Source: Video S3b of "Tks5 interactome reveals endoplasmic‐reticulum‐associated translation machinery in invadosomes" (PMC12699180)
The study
Invadosomes are dynamic actin-based structures that cells use to interact with and degrade the extracellular matrix. They can be organised as dots, rosettes or linear forms. The authors look for molecular components shared by these forms and ask whether the endoplasmic reticulum (ER) has any part in them. They use Src-transformed mouse fibroblasts (NIH-3T3-Src), which form large ring-like rosettes that are easy to image.

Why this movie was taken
It is one of several live recordings following actin and the ER together at single rosettes. The cells express lifeact-mRuby (red, F-actin) and KDEL-GFP (white/grey, ER). No drug treatment is stated for this movie. It is a single small merged crop (85 x 88 pixels, 100 frames) around one rosette, the red ring in the first frame. Imaging was by spinning-disk microscope at 37 °C; the methods give one image every 2 min for 4 h, but the interval of this file is not confirmed. No clock or scale bar is visible in the frames supplied.

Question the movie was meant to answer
How do the actin and ER signals at a rosette behave over time, and is there any relation between them?

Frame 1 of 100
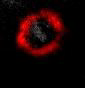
The Src-transformed fibroblast has built an invadosome rosette, a ring of branched, fast-turning-over F-actin on its matrix-facing surface. In such cells, active Src phosphorylates scaffolds such as Tks5 and cortactin, N-WASP and Arp2/3 then nucleate actin, and proteases including MT1-MMP are delivered to degrade matrix. Rosettes usually widen, drift, break and re-form because actin polymerises and is dismantled at different places around the ring. The ER is a membrane network that makes secretory and membrane proteins, stores calcium and exchanges lipids at contact sites; whether it takes part here is the question. Earlier work on these cells found ER concentrated in rosette centres, which it reached from above (PMC5966458). Lifeact-mRuby reports F-actin, and KDEL-GFP reports the ER lumen.

At the start the rosette is already assembled: F-actin forms an almost closed ring around an actin-poor centre. Two roughly opposite arcs are the richest in F-actin and one short flank is thin, so actin is probably not balanced evenly around the ring. ER lies inside the ring as an elongated patch running from the inner edge of one actin-rich arc into the centre. The rosette sits at the cell periphery, with the ER-rich cell body on one side, so the dark surroundings on its far side may lie outside the cell. The ER thus occupies the rosette's core, but one frame cannot tell whether it is recruited there or merely fills space that actin leaves free.

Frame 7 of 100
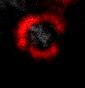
The rosette is losing actin locally: its ring opens at the flank that was already thin, so dismantling there now outpaces new Arp2/3-driven assembly. That flank thins to a faint strand, is a clear gap by frame 3 and has not resealed by frame 7, leaving a C-shaped rosette. F-actin stays densest on the side opposite the gap, while the arc on one side of the opening fades late and a narrower break appears between the dense arc and its other neighbour. With the overall diameter nearly constant, this looks like uneven turnover rather than expansion or collapse; local loss of Src-dependent scaffolds or adhesion is a possible cause that these markers cannot show.

The ER stays in the core throughout, changing shape and spreading somewhat toward the opening without clearly passing through it. Its persistence argues against a chance overlap in one frame, but retention by the rosette and simple confinement within it both remain possible.

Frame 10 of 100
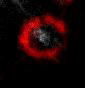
The rosette is rebuilding actin at one weak point while losing it at another, so turnover is local rather than a steady march to disassembly. The narrow break between the densest arc and the arc across from the top flank has filled by frame 8 and stays continuous. The arc beside the main opening, which had faded by frame 7, also regains F-actin, so that fading was a temporary dip. Meanwhile a thin actin-poor notch forms between this recovered arc and the densest arc, and persists through frame 10. The main opening remains, with at most a trace of F-actin across it. Renewed Arp2/3 nucleation at the surviving arcs could explain the repair, though lifeact cannot separate new assembly from filament rearrangement.

The ER remains in the core through both repair and loss, reshaping into a denser central patch by frame 10, with faint signal toward the opening. It neither leaves through the gap nor visibly extends to the repaired site, so ER contact there is not evidently needed for repair, within this resolution.

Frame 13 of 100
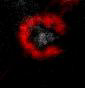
The rosette is repairing its actin-poor notch while its main opening stays unsealed, so the ring now consists of one continuous C. The notch beside the densest arc is still weak at frame 11, fills by frame 12 and holds at frame 13. F-actin also strengthens along the arc on the far side of the opening, whose tip extends slightly by frame 13, and the faint trace across the gap is lost. Probably Arp2/3 branches new filaments more readily from existing actin and scaffold, so short breaks heal while the wide gap, with little left to build on, persists.

The ER stays in the core but shifts within it: its end just inside the notch is still visible at frame 12, then fades, leaving a central patch with a lobe toward the opening. Proximity during this repair leaves local ER involvement possible, but the ER never clearly bridges the notch, and one coincidence cannot show cause.

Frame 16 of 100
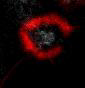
The rosette is remodelling actin around the C, still without closing it. F-actin extends the upper arc outward past its earlier tip, with a thin spike there at frames 15 and 16, while the lower part of the dense arc straightens. The ring sits nearer its open side by frame 16, but the whole field has moved sideways by about the same amount, so this is not the rosette migrating. The lower arc thins to a notch at frames 14 and 15 and is refilled by frame 16, another short gap healed within about two frames, which fits regrowth from nearby actin and scaffold. By frame 16 F-actin has thinned between the dense arc and the upper arc, a possible new weak point. A fine F-actin bundle runs from the rosette's lower side toward the next rosette along the cell margin, probably a peripheral cable linking them.

The ER's central patch and lobe merge into a broader patch that stays in the core. Its displacement is likewise mostly that of the field, so moving together with the ring is no evidence of coupling. The ER does not clearly bridge the healed notch, so direct contact is not evidently required.

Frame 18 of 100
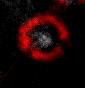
The rosette is now rounding up and narrowing its main opening, largely by reshaping the upper arc. The outward spike is gone by frame 17, and by frame 18 the F-actin tip has curved inward toward the lower arc, leaving a smaller but unsealed gap. Arp2/3-driven growth at the tip with loss along its outer edge could do this, as could contractile bending of the existing arc. The weak point between the dense and upper arcs refills by frame 18, while F-actin thins between the dense and lower arcs, so weak sites keep moving around the ring.

The ER goes from a diffuse patch at frame 17 to a more concentrated one at frame 18, still in the core. It shifts together with the ring, but the surrounding field shifts by nearly the same distance, so this says nothing about coupling. The ER reaches neither the advancing tip nor clearly the refilled site.

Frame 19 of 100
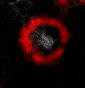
The rosette is close to resealing its main opening, now by building F-actin on both sides rather than mainly by bending the upper arc. The lower arc's tip, faint at frame 18, becomes much richer in F-actin, while the upper tip reaches slightly further toward it, leaving a short gap with weak signal. Arp2/3 nucleation from surviving actin and scaffold at the two ends would explain this, and fits the earlier idea that gaps heal once they are short, although sliding of existing filaments could contribute. The dense arc also extends toward the lower arc, partly bridging the weak junction between them.

The ER remains in the core as an elongated patch pointing toward the narrowing gap, with dark space still separating it from both tips. Its small shift matches that of the ring, but nearby actin moves similarly, so movement of the whole cell or field could account for it. Actin gain without visible ER contact again argues against a need for direct contact, within this resolution.

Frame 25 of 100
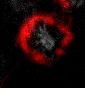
The rosette seals its long-standing opening but then loses actin next to it, so the weak site moves rather than disappears. F-actin bridges the two tips by frame 20, giving a nearly continuous ring and supporting the idea that short gaps heal readily. From frame 21 the lower arc breaks instead, and this new gap persists to frame 25. The former tip of that arc brightens and fades, and ends as an F-actin spot cut off from the lower arc. The flank above it bows outward and thins where it meets the upper arc, while the opposite dense arc stays rich in F-actin. Probably the dense side keeps more scaffold or adhesion, while actin loss repeatedly outpaces Arp2/3 assembly on the weaker side.

The ER remains in the core through closure and reopening, lengthening toward the upper arc by frame 25, with thin extensions near its inner edge. Its persistence is therefore not tied to whether the ring is closed, which weakens simple trapping by a complete actin barrier but leaves anchoring or partial confinement possible.

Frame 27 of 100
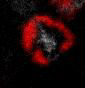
The rosette is redistributing actin: it mends its upper side while separating at the base of its dense arc. The thin junction between the upper arc and the outward-bowed flank fills by frame 27. The isolated F-actin spot fades at frame 26, and the flank then ends in a richer, inward-curving tip. The lower arc also gains F-actin, but its junction with the dense arc, already thin at frame 25, has parted at frame 26 and stays parted at frame 27, so the lower arc is a separate piece while the main gap persists. The dense arc shifts inward and straightens as the opposite flank holds its place, so this is not simply field drift. Contractile strain could have parted the junction, though local disassembly would also explain it.

The ER stays in the core and becomes more concentrated, with its long axis still running toward the upper junction with the dense arc. At frame 26 thin ER extensions and a small spot reach toward the main gap, and faint signal remains there at frame 27. This is the closest ER approach to an opening so far, but the gap does not close, so proximity is not evidently enough for repair.

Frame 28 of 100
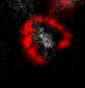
The rosette heals the break at the base of its dense arc within one frame, so F-actin again runs continuously from the upper arc through the dense arc to the lower arc. The lower arc's inner end has shifted outward into line with the dense arc, while its free tip has lost F-actin. The repair may therefore combine new Arp2/3 assembly with filaments sliding or realigning, and it suggests the break at frame 27 was a brief loss of continuity rather than lasting detachment. The dense arc is narrower, and F-actin has thinned at its junction with the upper arc. The main gap persists although the flank's tip stays rich in F-actin, so actin at one edge is not enough to close it.

The ER keeps its elongated patch in the core, with its end near the upper junction less extended. Faint signal now reaches toward the lower arc's free tip, not clearly to the healed break, again giving no sign that repair requires direct ER contact.

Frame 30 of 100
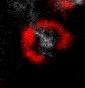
The rosette opens a second gap on its cell-body side, and ER now shows through it, so the core ER appears continuous with the network outside. The junction between the dense and upper arcs, already thin at frame 28, parts at frame 29 and remains actin-poor at frame 30. A thin ER strand extends from the core patch into this gap by frame 29 and meets faint ER outside the ring by frame 30. ER from the cell body had already been approaching the outer edge of this side of the ring since about frames 13 to 18, while the intact junction still stood. So the gap may simply reveal a link passing above or beside actin, as expected if ER reaches the core from above; ER entering after local disassembly, or helping to clear actin, also remain possible.

The core ER has also grown richer: its signal within the ring is now roughly twice that of the first frame or more, against about 1.5 times in nearby ER of the cell, so local enrichment adds to a general rise. Elsewhere the upper arc shifts inward and the lower arc regains F-actin, while the flank's tip broadens and loses peak signal. The main gap persists, with faint ER strands inside it, so ER nearby still does not predict closure.

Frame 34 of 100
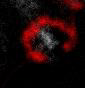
The rosette reseals its second gap by rebuilding F-actin across the spot where ER had been crossing. The ER strand still runs through the opening at frame 31; F-actin then narrows the gap at frame 32 and spans it by frame 33, joining the dense and upper arcs through frame 34. Arp2/3 assembly from the two edges, perhaps with filament sliding, probably makes this bridge. ER in a gap therefore does not prevent repair, and this is the closest match so far between ER position and actin gain, though the main gap stays open with faint ER nearby. The crossing strand is no longer visible; it may have withdrawn or be masked by actin in the merge.

The flank bows outward by frame 34, widening the C, while the dense arc loses its peak F-actin and actin becomes more evenly shared. The core ER does not spread into the enlarged space but stays elongated, with one end against the repaired junction. That weakens simple space-filling and favours some anchoring, perhaps to the cytoskeleton or the ER outside.

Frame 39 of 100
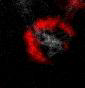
The rosette is breaking into separate arcs as actin loss outpaces assembly at several sites. The flank beside the main opening goes first: F-actin thins there at frame 36, leaving its tip as an isolated spot that fades by frame 39. A notch then separates the remaining shoulder from the upper arc at frame 38. The base of the dense arc parts at frame 37 but heals by frame 38, and the lower arc's tip extends by frame 39, so local assembly persists, probably through Arp2/3.

The ER broadens toward the main opening as the flank disappears, with thin strands reaching the isolated spot by frame 38. This tempers the anchoring idea from frame 34: the ER can spread when actin recedes. At frame 39 the junction between dense and upper arcs reopens where ER crossed before, and ER again occupies the gap. The ER's end lay against this junction beforehand, so a persistent strand masked by actin is plausible; whether ER weakens this site or simply follows a recurrent weak point remains unresolved.

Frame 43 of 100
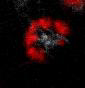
The rosette draws its pieces into a more compact but still open ring, repairing weak sites locally without gaining F-actin overall. The junction between the dense and upper arcs starts refilling at frame 40 and is continuous from frame 41. The base of the dense arc thins at frame 41, parts at frame 42 and is bridged again by frame 43, another quick short-gap repair. The shoulder thickens and shifts inward, and the isolated spot regains F-actin by frame 43, so its earlier fading was a dip. Meanwhile the lower arc's free tip retracts, and the ring's total F-actin signal ends about where it began the interval. Arp2/3 assembly at surviving actin, with loss along outer edges, could explain this; contractility could also help draw the pieces in.

The core ER withdraws its dense end from the repaired junction and splits into two richer patches by frame 43. ER strands persist beside the spot and run between it and the shoulder, both of which gain actin. This is compatible with local ER support, but the dense arc's base heals without clear ER bridging, so no general requirement emerges.

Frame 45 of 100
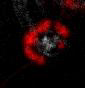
The rosette is consolidating actin along its dense side while failing to hold its junction with the shoulder. The dense and lower arcs stay joined and smooth into one crescent by frame 45, bowing slightly outward, so the repair at the dense arc's base has lasted. Weak F-actin links the upper arc to the shoulder at frame 44, but a clear gap is back at frame 45. Probably Arp2/3 assembly at this bridge was too weak to outlast local disassembly. The isolated spot persists without closing the main opening.

The ER stays in the core but spreads toward the lower arc, with a strand near its inner edge at frame 44 and a small patch there at frame 45. Outside, ER reaches the dense-upper junction as F-actin thins along its outer edge, again linking this site with ER approach, though actin still spans it. The shoulder gap reopens without clear ER crossing, so ER entry is not evidently needed for actin loss.

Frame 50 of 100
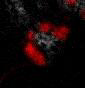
The rosette is splitting into two actin assemblies and losing F-actin faster than before, its total signal falling by almost a third since frame 45, as the dense arc, its most stable part until now, thins. The shoulder gap reseals by frame 46, so the failure noted at frame 45 was brief; upper arc and shoulder then remain largely joined, with a weak link by frame 50. The recurrently weak dense-upper junction thins at frame 47 and opens widely over frames 48 and 49. The dense arc dwindles to a small remnant, while the lower arc becomes the richest in F-actin and the isolated spot fades. Local disassembly now outruns Arp2/3 assembly at most sites. Rosettes in such cells can also divide by myosin II-dependent fission (PMC5765046), and contractility could contribute here, though the net loss points mainly to dismantling.

The core ER spreads as the junction opens, then by frame 50 lies closer to the upper arc and the gap. It has lost much less signal than the actin over these frames, so here actin loss leads. Faint ER lies outside the gap, but no clear strand crosses it. Because actin thins first, the ER more likely follows the cleared space than opens it. Faint ER also lines the lower arc's tip, without closure of the main opening.

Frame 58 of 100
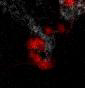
The rosette completes its split and rearranges one part into a smaller hook, although it keeps losing F-actin overall, about a quarter between frames 50 and 58. The dense remnant regains F-actin and rejoins the lower arc by frame 51, so the shift toward the lower arc inferred at frame 50 was short-lived. The upper arc and shoulder stay separate, break into two spots by frame 57 and keep fading. Meanwhile faint F-actin appears inside the crescent at frames 53 and 54 and becomes a distinct spot at frame 55. The crescent breaks at frames 55 and 56, leaving its upper end beside this spot; by frame 57 spot, upper end and lower crescent join again, curling around a new, smaller actin-poor centre. Because the spot arises away from existing arcs, local Arp2/3 nucleation is more likely than sliding alone.

The ER condenses into a band between the two assemblies, vacating the space before the spot strengthens, and becomes clearly continuous with ER outside. By frame 58 it borders the hook's open side, with little in the new centre. The ER thus follows the cleared corridor beside both growing and fading actin, so its proximity alone predicts neither outcome.

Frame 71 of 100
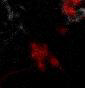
The rosette loses its ring architecture and collapses into a compact actin patch, so the smaller hook forming at frame 58 was a short-lived rebuild. The hook parts by frame 60, and by frame 62 its upper part is reduced to two F-actin spots with ER between them. By frame 65 these are gone as separate structures, and the rosette has lost about half of the F-actin it had at frame 58; the lower crescent has become a patch without an actin-poor centre. From frames 64 to 71 the patch spreads and its peak signal falls, but its total F-actin stays nearly constant, so filaments are probably being redistributed rather than lost. It then consists of a broad patch and a richer spot.

The ER reaches between the fading spots until about frame 63, touches only the patch's edge by thin strands at frames 65 and 66, then retracts and fragments. ER therefore leaves while the hook is being dismantled and after most of the rosette's original actin has gone, so its withdrawal does not precede the main loss. In a wider view of the same cell, the ER network draws back toward the cell body on this flank, so general withdrawal of cytoplasm may remove it. A neighbouring actin assembly, probably in the adjacent cell, curves around an ER-containing space by frame 71, so the association may recur where a core exists; cause remains unresolved.

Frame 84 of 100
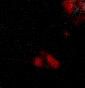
The remnant is condensing and fragmenting into dot-like actin clusters, not rebuilding a rosette. A slightly actin-poor centre at frame 73 is lost by frame 75, as the broad patch and separate spot draw together. They form one denser elongated mass through frame 80, which then splits, leaving a round and an elongated cluster with faint F-actin between them by frame 84. While the mass condenses, its peak signal rises as its area shrinks, but its total F-actin hardly changes until about frame 82 and then declines. Contraction or crosslinking of existing filaments is therefore more likely than a burst of new Arp2/3 assembly, though balanced turnover at surviving scaffold would look the same.

ER nearby is nearly undetectable from about frame 72, yet the clusters persist, so visible ER contact is not needed to retain F-actin there. A wider view of the same cell keeps bright ER and sharp rosettes elsewhere, so bleaching or general defocus does not explain this, and ER on this flank has drawn back toward the cell body. ER association thus coincides better with a ring-like core than with actin alone, without showing that it maintains that architecture.

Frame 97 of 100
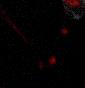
The remnant is now disassembling to two small F-actin dots, one of them faint, so loss finally outpaces Arp2/3 assembly: most of the F-actin left at frame 84 is gone by frame 97. It first makes one brief attempt at ring-like order: by frame 86 the two clusters join into a small cup around an actin-poor centre, but this separates into three dots by frame 88. These draw into one patch at frame 91, then part into two small spots by frame 94, and one of these is barely visible at frame 97. A separate dot nearer the neighbouring assembly persists, so loss is not uniform. A faint straight F-actin bundle also emerges and sharpens. In a wider view of the same cell, curved actin bundles now appear to mark a cell margin drawn back from this site, and the straight bundle runs from there toward the dots, so it may be a retraction fibre; actin transfer from the rosette is not shown.

The cup has at most a faint ER speck at its open side, so an actin-poor centre can form briefly without a clear ER core. At the neighbouring assembly, ER persists and concentrates beside receding actin, again showing that nearby ER does not guarantee actin retention.

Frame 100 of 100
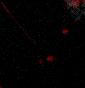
The remnant persists as two small F-actin dots that trade strength. The fainter dot gains F-actin by frame 99, when it briefly outshines its dimming neighbour, then weakens by frame 100 as the other dot partly recovers. Weak Arp2/3 assembly and disassembly probably still compete at residual scaffold, although small focus changes could alter such dim signals. The dot nearer the neighbouring assembly also survives, and no ring re-forms. The straight F-actin bundle remains thin and faint, without reaching the dots, which now appear to lie beyond the withdrawn cell margin.

No clear ER accompanies the dots, while at the neighbouring assembly ER spreads over and beside actin that is losing signal. Across the movie, ER built up in the rosette's core while ring-like order lasted and withdrew during its collapse, after actin had already begun to fall, yet actin gaps opened and healed with or without visible ER contact. This supports a spatial association with the rosette core, but whether ER sustains the rosette or follows its architecture needs perturbation to decide.

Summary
The Src-transformed fibroblast maintains its rosette by balancing F-actin assembly, probably by Arp2/3 at Src-dependent scaffolds, against local disassembly. The interval is unconfirmed: this is a crop of a 241-frame whole-cell recording, so 99 intervals last about 99 min if that recording spans the stated 4 h, or 198 min at the stated 2 min per frame. The rosette starts at the cell periphery as an almost closed ring with ER in its actin-poor core. A flank opens by frame 3, reseals at frame 20, and a neighbouring gap opens from frame 21. Until about frame 47, actin repeatedly breaks and heals around the ring. Core ER meanwhile rises to about two to three times its starting signal by frames 28–34, more than the roughly 1.5-fold rise in other peripheral ER of this cell. Total F-actin declines slowly from about frame 30, halves by about frame 50 as the ring splits, and is down to about a fifth by frame 64, despite a brief hook at frame 58. ER leaves the core mainly over frames 53–65. The remaining patch spreads, condenses with little net loss until about frame 82, then breaks down to two small dots at frame 100.

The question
The movie answers this partly. The two signals behave differently: actin turns over locally around the ring, while ER persists and builds up in its core, then is lost as ring order collapses. This supports a spatial association with rosette architecture. In time, actin loss leads: F-actin was at half its starting level near frame 50, when core ER was still at about 70% of its peak, so ER withdrawal did not trigger the main collapse here. No consistent local relation appears: gaps heal with ER crossing them (frames 31–33) or without clear contact (frames 12, 28, 43), and ER also borders fading actin (frames 50–58). Clusters persist without visible ER (from about frame 72). In the same cell, another rosette kept its ring through all 100 frames with ER in its core, and still kept it later (about frames 85–133) while its core ER fell several-fold. One rosette in an untreated merge cannot show whether ER supports the rosette or follows it.

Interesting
1. The junction between the dense and upper arcs opens repeatedly, with ER crossing at frames 30 and 39 and lying close by at frame 50. It faces the cell body, and ER nears its outer side from about frames 13–18, before it opens. It may be a persistent ER passage, perhaps microtubule-guided or running above the actin, or simply a weak site. The recurrence is fairly certain, the cause is not. Separate-channel z-stacks with a microtubule marker, then acute microtubule depolymerisation, would test this.

2. Short breaks often heal within one or two frames, whereas wide openings persist. Repair may depend on nearby actin and scaffold. Confidence is moderate. Laser-cut gaps of different widths, with Tks5 imaging and Arp2/3 inhibition, could test it.

3. ER enrichment peaks while the ring is already open and its actin is starting to fall, so a rich core did not prevent collapse. ER then leaves as the hook is dismantled, and a wider view shows this flank of the cell drawing back, with the last dots apparently beyond the margin. The order is fairly certain for this rosette; whether cell retraction removes both ER and adhesion is a guess. A membrane marker with acute ER displacement, in many rosettes, would separate these.

